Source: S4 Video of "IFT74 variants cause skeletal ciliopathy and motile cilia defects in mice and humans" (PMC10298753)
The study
The authors study people with variants in IFT74, a subunit of the intraflagellar transport machinery that carries proteins into cilia, together with mouse Ift74 alleles. Some of the affected people had respiratory symptoms, so nasal brush biopsies were taken and the airway cells were filmed live.

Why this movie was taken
It is the control recording, to be compared with similar films from two affected siblings. It shows respiratory epithelium from a control individual, filmed immediately after collection, with no culture period. The picture is a single greyscale panel of live video microscopy; no fluorescent marker or stain is mentioned, so contrast comes from the cells themselves. No labels, clock or scale bar are visible in the two frames supplied, and frame interval and magnification are not given in the text available. The file has 66 frames of 720 by 480 pixels.

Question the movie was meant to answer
In freshly collected airway cells from a control individual, are cilia present on the cells, and what movement, if any, do they show?

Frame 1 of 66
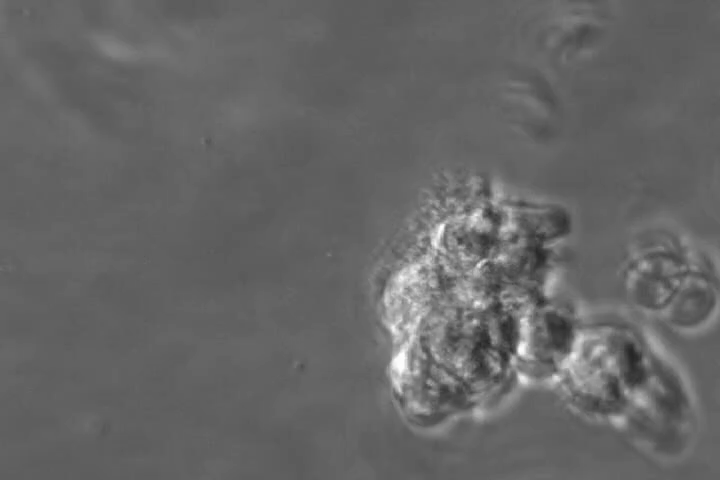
A nasal brush tears off small clumps of airway epithelium, and this one appears to have kept its ciliated surface: along one upper flank the cells carry a dense, finely textured fringe that projects into the medium, most likely the cilia of several neighbouring multiciliated cells. An attached cell beyond a narrow bridge has a shorter, rougher dark band along its lower edge, possibly a second ciliated surface. The other borders are mostly smooth and rounded, probably exposed sides and bases of cells or non-ciliated cells such as secretory or basal cells. The separate rounded cells nearby were probably shed or carried along by brushing.

In airway epithelium generally, each multiciliated cell bears a couple of hundred motile cilia. Dynein arms burn ATP to slide the axoneme's microtubule doublets, and the resulting bend, repeated around ten times a second and coordinated between neighbours, moves mucus. Cilia have no ribosomes, so intraflagellar transport must bring in their building material; IFT74, in the IFT-B complex, pairs with IFT81 to bind tubulin cargo [PMC10586200]. Defective transport could therefore leave cilia short, sparse or absent, and this control sets the reference.

At this moment the cells seem intact and the fringe dense, although individual shafts are hard to resolve. Its granular blur could be overlapping cilia or cilia caught in motion; one frame cannot show beating, so the later frames must test that.

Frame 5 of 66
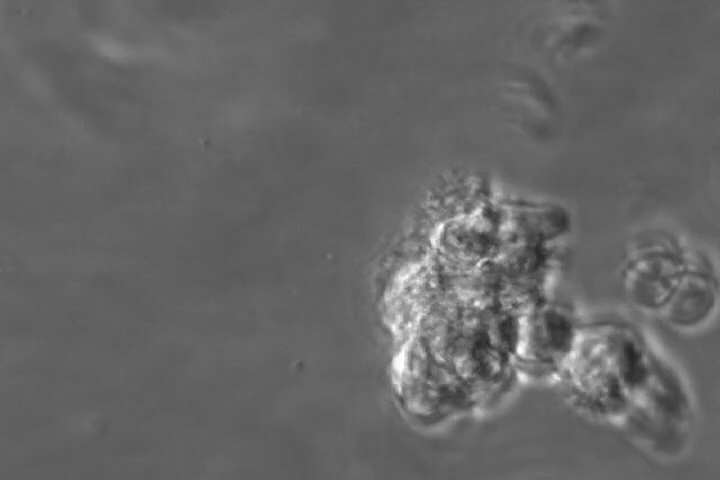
The cilia along the upper flank are probably beating: their fine tufts rearrange by the end of this interval, while the cell bodies beneath and the separate rounded cells shift by no more than a few hundredths of a cell diameter. That difference argues against the whole clump drifting or refocusing, and fits dynein-driven bending of shafts anchored at their basal bodies. The fringe changes little over the first few frames and then more abruptly. Part of that jump may be video compression, since texture inside the clump shifts at the same moment, so I would not yet read a stroke, direction or beat frequency from it.

The short, rough fringe on the lower edge of the attached cell, beyond the narrow bridge, breaks into dark speckles over the same frames. That makes it likelier that this edge is a second ciliated surface. Small particles in the open medium barely move, so the cilia are not visibly driving flow there.

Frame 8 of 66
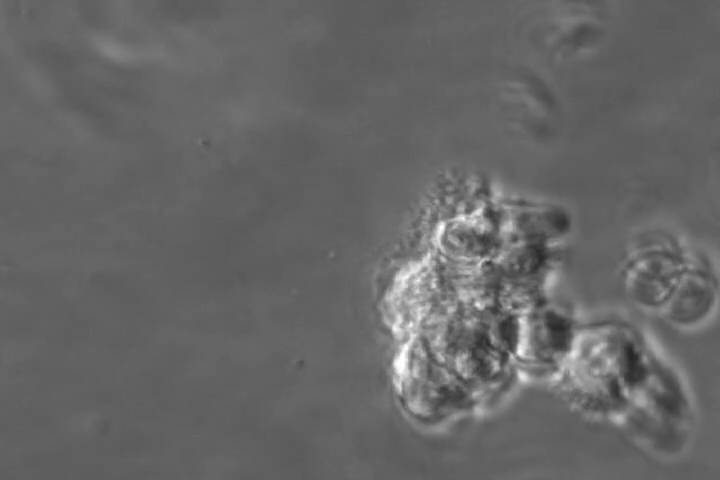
The cilia on the attached cell beyond the bridge now give the clearest sign of beating. At the start their dark, speckled texture lies partly across the cell's lower face. Over the next two frames it shifts outward until short tufts stand off the lower edge, leaving the face smoother, and it stays near that edge at the end. The cell's outline and the bridge hold still, so the shafts are probably swinging about their anchored bases as dyneins slide the doublets, rather than the cell moving. Whether this is part of a power or a recovery stroke cannot be told, and without a frame interval successive pictures may sample different beats.

The upper fringe also rearranges from frame to frame while the cells beneath keep their places. Because these changes recur, compression alone is now a weaker explanation than it was earlier. Motility on two separate surfaces suggests that several control cells kept working cilia after brushing. Particles in open medium shift only slightly, so directed flow there remains undemonstrated.

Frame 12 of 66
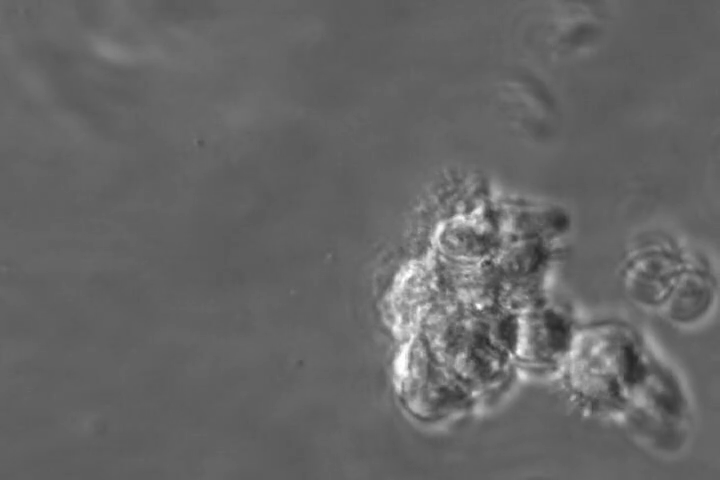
The cilia on the attached cell beyond the bridge now show the first sign of a repeating swing, which is what beating requires and drift does not produce. Their dark band at the lower edge moves steadily away from its starting form: it breaks into separate tufts and ends as short, sharp tufts with bright tips. This closing pattern resembles the one seen five to six frames earlier more than anything in between, so the shafts have probably gone through about one cycle. The likely mechanism is dynein activity alternating between opposite sides of each axoneme, so that the bend reverses. One return is too little to fix a rhythm, and without a frame interval it cannot be turned into a frequency; stroke direction also cannot be read.

The upper fringe keeps reshuffling over nearly stationary cells. On the flank facing the detached pair of rounded cells, fine streaks beside a dark cell also change, possibly marking a third ciliated surface.

Two particles off the upper fringe creep slowly away from the clump, while a lower one hardly moves. That uneven drift could be weak cilia-driven flow, but Brownian motion or a slow current in the medium would explain it equally well.

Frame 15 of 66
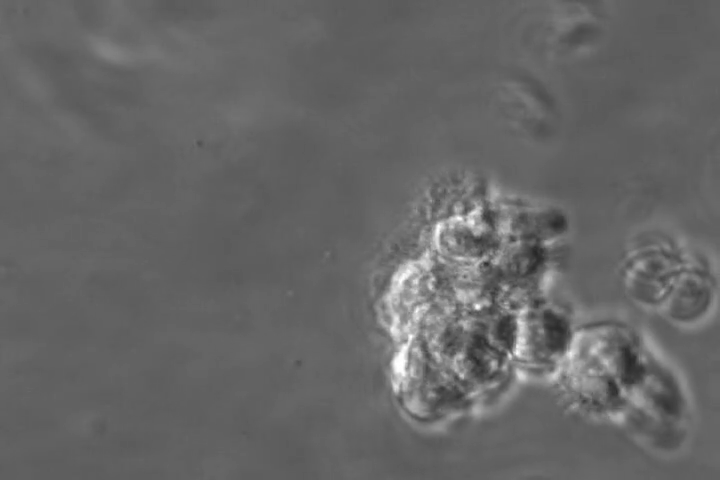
The cilia on the attached cell beyond the bridge keep beating, and neighbouring shafts now seem to share an orientation. Their sharp tufts become a comb of near-parallel tips standing off the lower edge, then slant into a finer fringe, and finally form short, dark tufts close against the cell. In airway cells generally, planar polarity and the apical cytoskeleton align the basal bodies, while hydrodynamic coupling helps neighbouring cilia beat in sequence. That probably explains the shared lean, although the frames cannot show a travelling wave. The tufts look short, perhaps because the cilia are seen foreshortened.

The upper fringe keeps its extent while its fine texture reshuffles, and the streaks on the flank facing the detached pair fade and return, making a third beating surface somewhat likelier.

The lower particle now creeps slightly the same way as the two nearer the clump, but so do the attached cell, the bridge and the detached pair, by a few hundredths of a cell diameter. That carries particles on one side away from the clump and brings the pair on the other side closer. A shift shared by cells and particles looks like movement of the medium or of the whole preparation, not fluid pumped outward by the cilia.

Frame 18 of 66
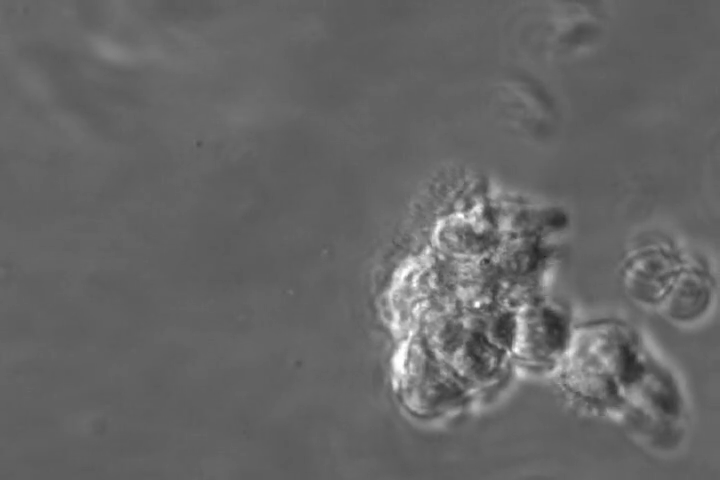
The cilia on the attached cell beyond the bridge complete another swing. Their short, dark tufts blur into a softer fringe, reappear as a comb of separate tips reaching farther from the lower edge, then fold back into a dark line against the cell. The comb resembles the one five frames earlier, so the same shafts are probably bending repeatedly. Sustained bending also implies that ATP still reaches the dyneins, so this cell is probably alive rather than merely intact.

Between the last two frames the whole clump lurches by a few hundredths of a cell diameter, and the particle nearest the upper fringe moves with it, while the detached pair and the lower particles hardly do. The clump is therefore loosely held and can rock. Its own beating cilia could push it, since cilia on a free fragment exert an equal and opposite force on the tissue, but a disturbance of the medium close by would look the same.

The upper fringe also reshuffles, ending with finer, roughly radial streaks, as expected if overlapping shafts are changing angle. The flank facing the detached pair again changes its short streaks, still only a probable ciliated surface. Cilia-driven flow remains unproven, because the one particle that moves noticeably is travelling with the clump.

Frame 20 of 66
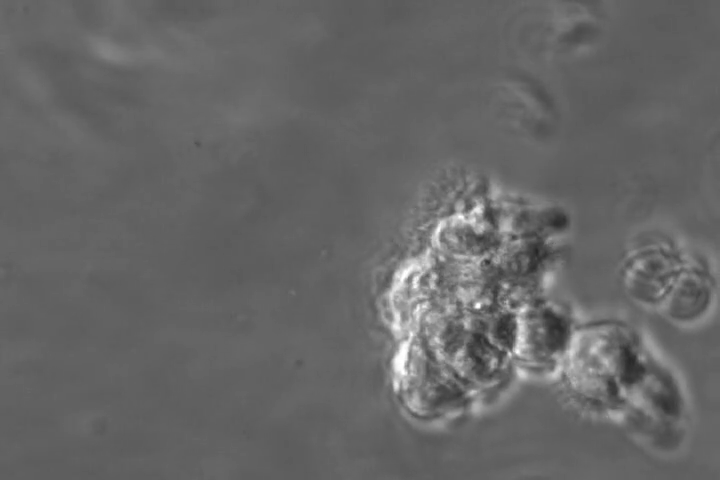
The cilia on the attached cell beyond the bridge swing out again: their dark tufts, gathered close to the lower edge, separate into a rough comb and then spread into a finer, paler fan reaching into the medium. The cell outline and bridge hold still, so bending shafts still explain this best. The softer look at the end could mean that neighbouring shafts are at different phases of their beat, or that they moved during the exposure.

Over the flank facing the detached pair, streaks beside the dark cell stand out farther by the end, which adds to the case for a third ciliated surface. The upper fringe reshuffles without changing extent.

Two particles level with or above the upper fringe edge slightly away from the clump, while two lower ones edge toward it. That argues against one uniform current. A tethered clump with beating cilia could set up recirculating flow, but displacements this small could also be Brownian.

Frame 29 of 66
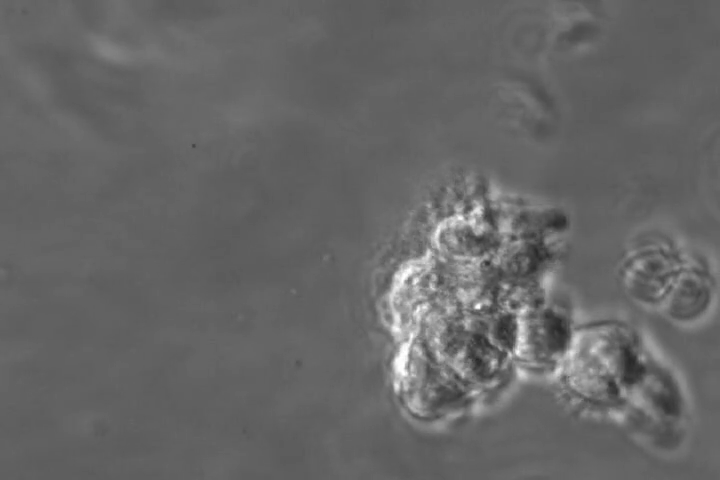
The cilia keep beating on the attached cell beyond the bridge, and enough swings have passed to show a rhythm. Their fine, pale fan gathers into darker, shorter tufts, softens and spreads again, then ends as a comb of distinct tips; similar forms come back about every five frames, with no lasting change in the cell's outline. That regularity is expected if dyneins bend the axonemes reversibly and their elastic links help straighten them, and it is hard to explain by drift or refocusing.

On the flank facing the detached pair, short tufts beside the dark cell blur, stand out sharply, fade and return while the cell stays nearly in place. They repeat about every ten to eleven frames, so this is now best read as a third beating surface, with a cycle about twice as long as on the attached cell. Video compression would be expected to repeat at one interval everywhere, so it does not explain two rhythms.

The upper fringe ends coarser, with darker clumps in place of fine radial streaks, probably because overlapping shafts bunch at similar angles.

The uppermost particle creeps away from the clump, but the one nearest the fringe shifts slightly toward it and lower ones barely move. That gives my recirculating-flow suggestion no clear support.

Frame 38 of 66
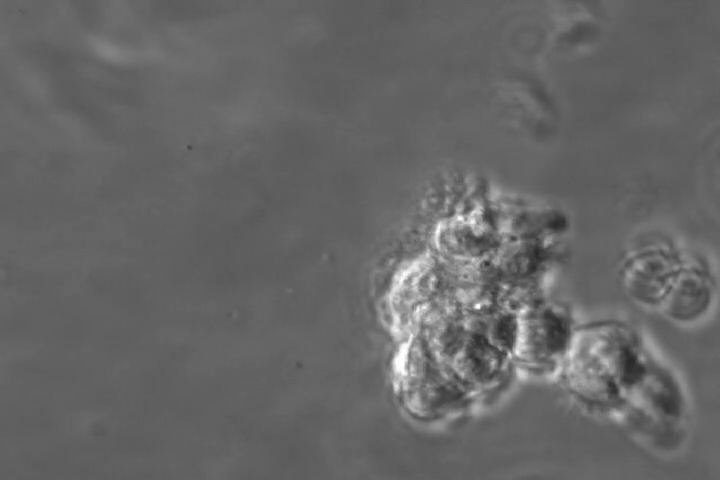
The cilia on the attached cell beyond the bridge keep their five-frame rhythm without visible loss of reach, passing through nearly two cycles here. Their comb of tips softens into a finer fringe, stands out again as longer, slanted tufts, then shortens and ends as a faint fringe close to the cell, whose body stays put. Such bending needs assembled axonemes with working dyneins, so intraflagellar transport presumably delivered enough building material when these cilia grew. The beating does not report transport itself, which is not visible here.

The tufts on the flank facing the detached pair sharpen, swing to a steeper slant and fade over a nearly stationary dark cell, at about half the attached cell's rate. Farther along the same side, the rim of the dark cell at the bridge flickers about every six frames; it may bear cilia seen edge-on, or be nudged by cilia out of focus. In the zebrafish nose, cilia of one cell share a frequency while different patches differ [PMC9940908], and separate rhythms here would fit cells beating independently.

Particles farther out, level with or above the fringe, creep away from the clump, while the one nearest it barely moves. Cilia-driven flow should usually be strongest near the cilia, so a slow current is more likely, unless the particles lie at different depths.

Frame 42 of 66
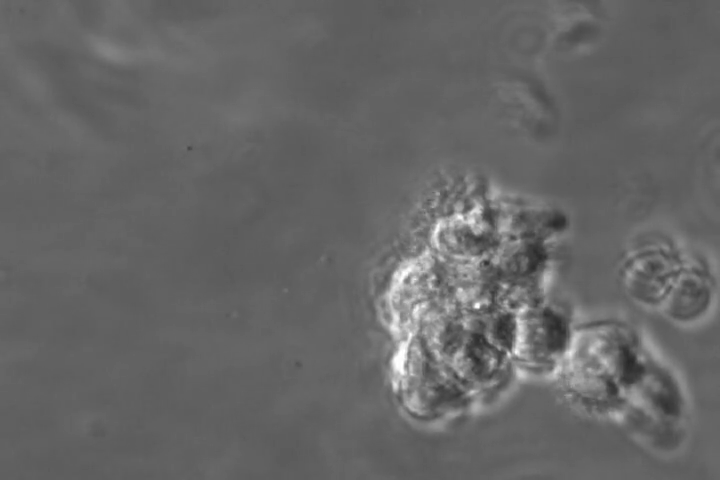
The cilia on the attached cell beyond the bridge probably do not all reach the same point of the beat together. From a faint fringe, tufts first stand out most clearly along the part of the lower edge farther from the bridge. A more even comb follows along much of that edge, and finally short, dark tufts lie close to the cell. In airway cells generally, neighbouring cilia beat slightly out of step as metachronal waves; two stages along one edge are compatible with that but do not demonstrate a wave.

On the flank facing the detached pair, streaks sharpen into long spikes beside the dark cell, then blur and fade. The upper fringe breaks from beaded rows into finer grain.

Two particles beside the clump creep away from it, while a higher one and a distant speck stay almost still. The clump itself rocks slightly the same way, so part of that motion may be fluid carried along with it, and the evidence for flow pumped by the cilia is no stronger than before.

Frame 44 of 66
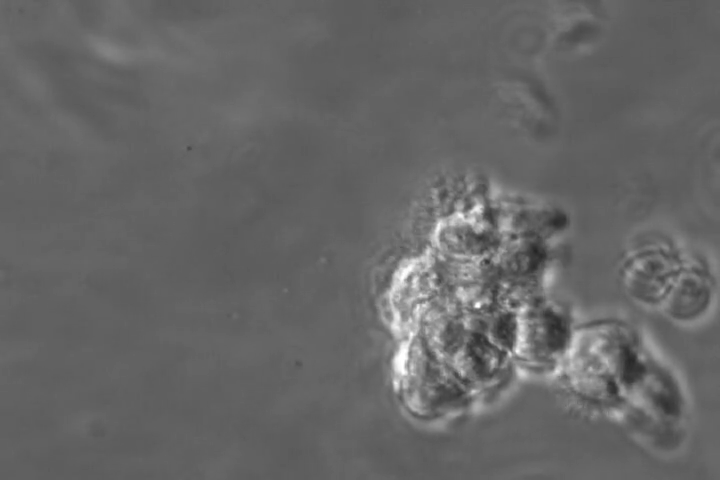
The cilia on the attached cell beyond the bridge swing outward again. Their short, dark tufts first separate into a comb, then open into a finer, paler fan that reaches farther from the lower edge, while the cell body keeps its shape. This extended position is the most useful for the comparison with the siblings, because it best shows how far the shafts reach. Poor delivery of tubulin by intraflagellar transport could shorten that reach even if the dyneins still worked. Without a scale bar, though, length can only be judged against the cell, and tilted shafts would look shorter than they are.

On the flank facing the detached pair, the streaks beside the dark cell end as a soft blur standing farther out, again consistent with beating. The upper fringe regains darker clumps, probably as overlapping shafts bunch together.

The free particles barely move, while the clump rocks back slightly toward the detached pair. Distances between clump and particles therefore change mainly because the tissue moves, which gives no support to flow.

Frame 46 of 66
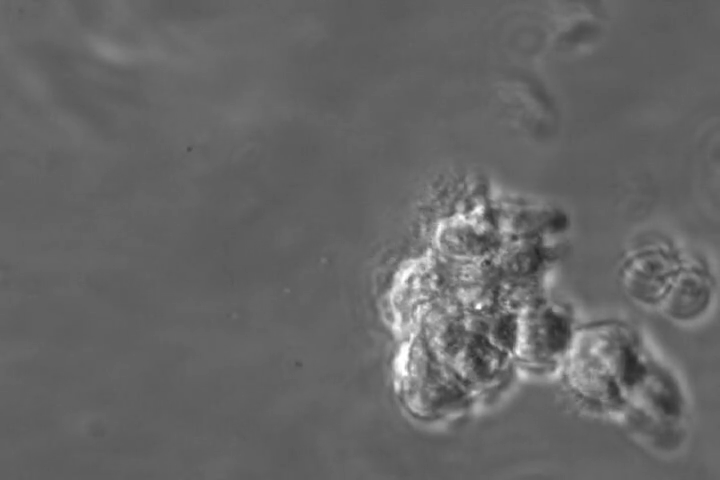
The cilia on the attached cell beyond the bridge fold back from their extended position. Their pale fan first sharpens into a comb of separate tips, then shortens into darker tufts close to the lower edge, while the cell keeps its shape. In airway cilia generally, the shaft is nearly straight in the power stroke and bends low over the cell in the recovery stroke, with the central pair and radial spokes helping to pattern dynein activity. The extended and folded forms would suit that asymmetric beat, but a simple swing toward or away from the viewer would look similar.

On the flank facing the detached pair, the blur resolves into darker streaks beside the nearly stationary cell, and the upper fringe breaks from clumps into finer grain, so both surfaces probably remain active.

The clump rocks by about a hundredth of a cell diameter toward the detached pair, which stays where it is, as does the lower particle; the particles closest to the fringe shift slightly with the clump. The tissue is therefore moving on its own and not with the whole field, probably because it is only loosely held, and the smallest drifts beside it are weak evidence for flow.

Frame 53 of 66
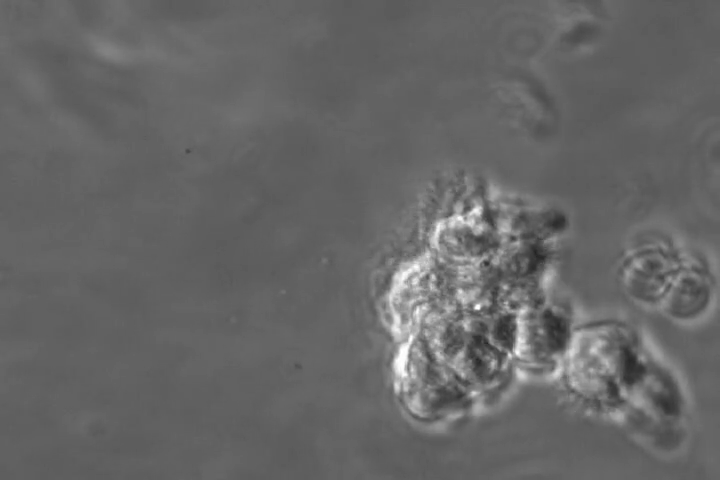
The upper fringe shows the shafts of its cilia again. Fine, near-parallel streaks first lean outward from cells that almost hold their places, and by the end upright streaks stand in their place. Neighbouring shafts, or small bundles of them, have probably tilted to similar angles in the focal plane and then changed angle, so the grain between such moments is likely cilia seen overlapping or nearly end-on. This supports cilia rather than adherent mucus. So does a rhythm: the part of the fringe lower on this flank repeats its texture about every seven to eight frames, slower than the attached cell. The crest of the fringe shows no clear rhythm, perhaps because cilia of several cells overlap there.

On the attached cell, the cilia stand out as a comb, soften, and form distinct tufts again, ending dark and slanted along the lower edge. The streaks above look longer than these tufts, which fits my guess that the latter are foreshortened. The flank facing the detached pair sharpens into short spikes, so all three surfaces stay active.

Small particles creep by different amounts in different directions, which favours Brownian motion over visible cilia-driven flow.

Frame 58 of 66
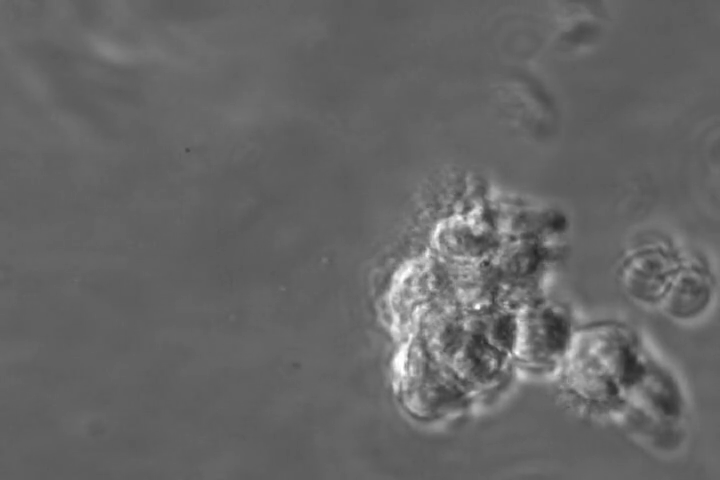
The upper-fringe cilia pass from streaks back to grain. Their near-parallel streaks persist for the first few frames, then break up by the end, while the fringe keeps its extent and the cells beneath stay almost in place. The fringe has alternated between streaks and grain before, so neighbouring shafts have probably moved to different bend angles or out of the focal plane once more; alignment is a passing stage of motion rather than a fixed posture.

On the attached cell beyond the bridge, the comb sharpens into curled tufts, spreads into blunt teeth, softens, and ends as a finer, darker fringe close to the edge, about one full cycle. On the flank facing the detached pair, the spikes blur into soft streaks.

All three surfaces thus probably remain active in tissue cut off from nerves and blood. In airway cells generally, the axoneme generates its own rhythm, while calcium and cAMP mainly adjust the rate. Free particles barely move, so flow remains unproven.

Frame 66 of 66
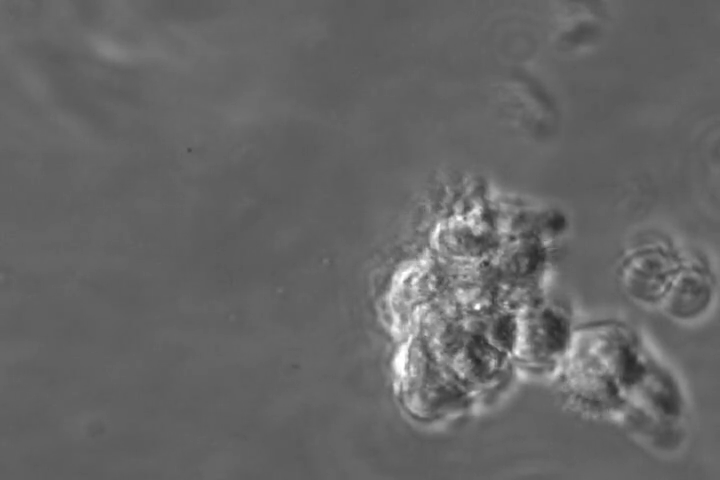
The cilia are still beating on all three surfaces as the recording ends, so this control clump shows no sign of tiring or losing cilia. On the attached cell beyond the bridge, the low fringe opens into a comb of separate tips, softens, and passes through short tufts again before ending as a finer fringe. Its cycle has stayed near five frames in both halves of the recording, and its motion still reaches about an eighth of a cell width beyond the edge. On the flank facing the detached pair, blurred streaks sharpen, fade and return as thin spikes, still at a cycle near ten frames. The upper fringe gathers from fine grain into coarser tufts, probably as neighbouring shafts bunch at similar angles.

The control cells therefore carry cilia that bend repeatedly and rhythmically, which implies that intraflagellar transport supplied enough material to build them and that their dyneins have ATP. Rates differ between surfaces, so the clump's cells do not share one beat. For the siblings, the informative comparisons are ciliary coverage, reach, motion and regularity. Frequency in beats per second and the waveform cannot be judged here, and particles shift only slightly, in differing directions, so effective flow remains undemonstrated.

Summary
Airway multiciliated cells move mucus with cilia whose dyneins slide microtubule doublets. Intraflagellar transport, including IFT74, supplies the material to build these cilia. This brushed clump keeps a dense ciliary fringe along its upper flank (frame 1). From about frame 5 its fine texture changes while the cells beneath stay nearly still. The clearest motion is on the attached cell beyond the narrow bridge, where cilia extend as a comb or fan and return close to the cell about every 5.3 frames, through frame 66. The flank facing the detached pair swings its spikes about every 10 frames, and the lower part of the upper fringe repeats about every 7 to 8. These rhythms persist in both halves of the movie, and on the attached cell reach does not decline. In the upper fringe, streaks of aligned shafts come and go, for example near frames 49 to 54. The clump shifts over frames 12 to 17, lurches at frame 18 and rocks slightly afterwards, largely independently of the detached pair. Dynein-driven bending of anchored shafts explains the rhythmic motion best. Transport itself is not visible, and compression limits fine detail.

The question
The movie answers the main question clearly: cilia are present on these control cells, and they beat rhythmically. Frame 1 shows the dense upper fringe. Frames 12 to 29 show several cycles on the attached cell over an almost steady cell body, frames 42 to 46 show one outward and return swing, and motion continues to frame 66. Frames 49 to 54 show individual shafts or bundles in the upper fringe. The answer is only partial for the kind of movement. Cycles can be counted in frames and compared between surfaces, provided that no whole beats fall between frames. Without a frame interval or scale they cannot become beats per second, nor reach a length. Waveform, stroke direction and effective flow are unresolved. One clump also cannot represent all control cells, and the siblings are not shown here.

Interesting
First, ciliated surfaces face different directions and beat at different rates, from about 5 to 10 frames per cycle. I am confident of the three surfaces and of the difference. The rim of the dark cell at the bridge, flickering every six frames, may be a fourth, with less confidence. In the zebrafish nose, frequency patches correspond to individual cells [PMC9940908]; damage or depletion after brushing could also slow some cells. High-speed imaging before and after added ATP, with tubulin and junction staining afterwards, would help separate these.

Second, cilia along the attached cell's edge seem to reach different beat stages around frame 42. In the second half the pattern hints at travel away from the bridge, but the first half does not show it, so confidence in a metachronal wave is low. High-speed kymographs along the edge, repeated in more viscous medium, could decide.

Third, beating continues with little visible particle transport. The uppermost particle drifts away until about frame 38 and then nearly stops, while a lower one holds still until about frame 29 and then drifts. The detached pair moves toward the clump over the first 17 frames, in the same direction as the early particle drift, so a current or movement of the preparation explains that part better than outward pumping. The clump's rocking could be recoil from its own cilia; this is a guess. Tracking added beads at known depths, before and after dynein inhibition, would test whether cilia drive either motion.

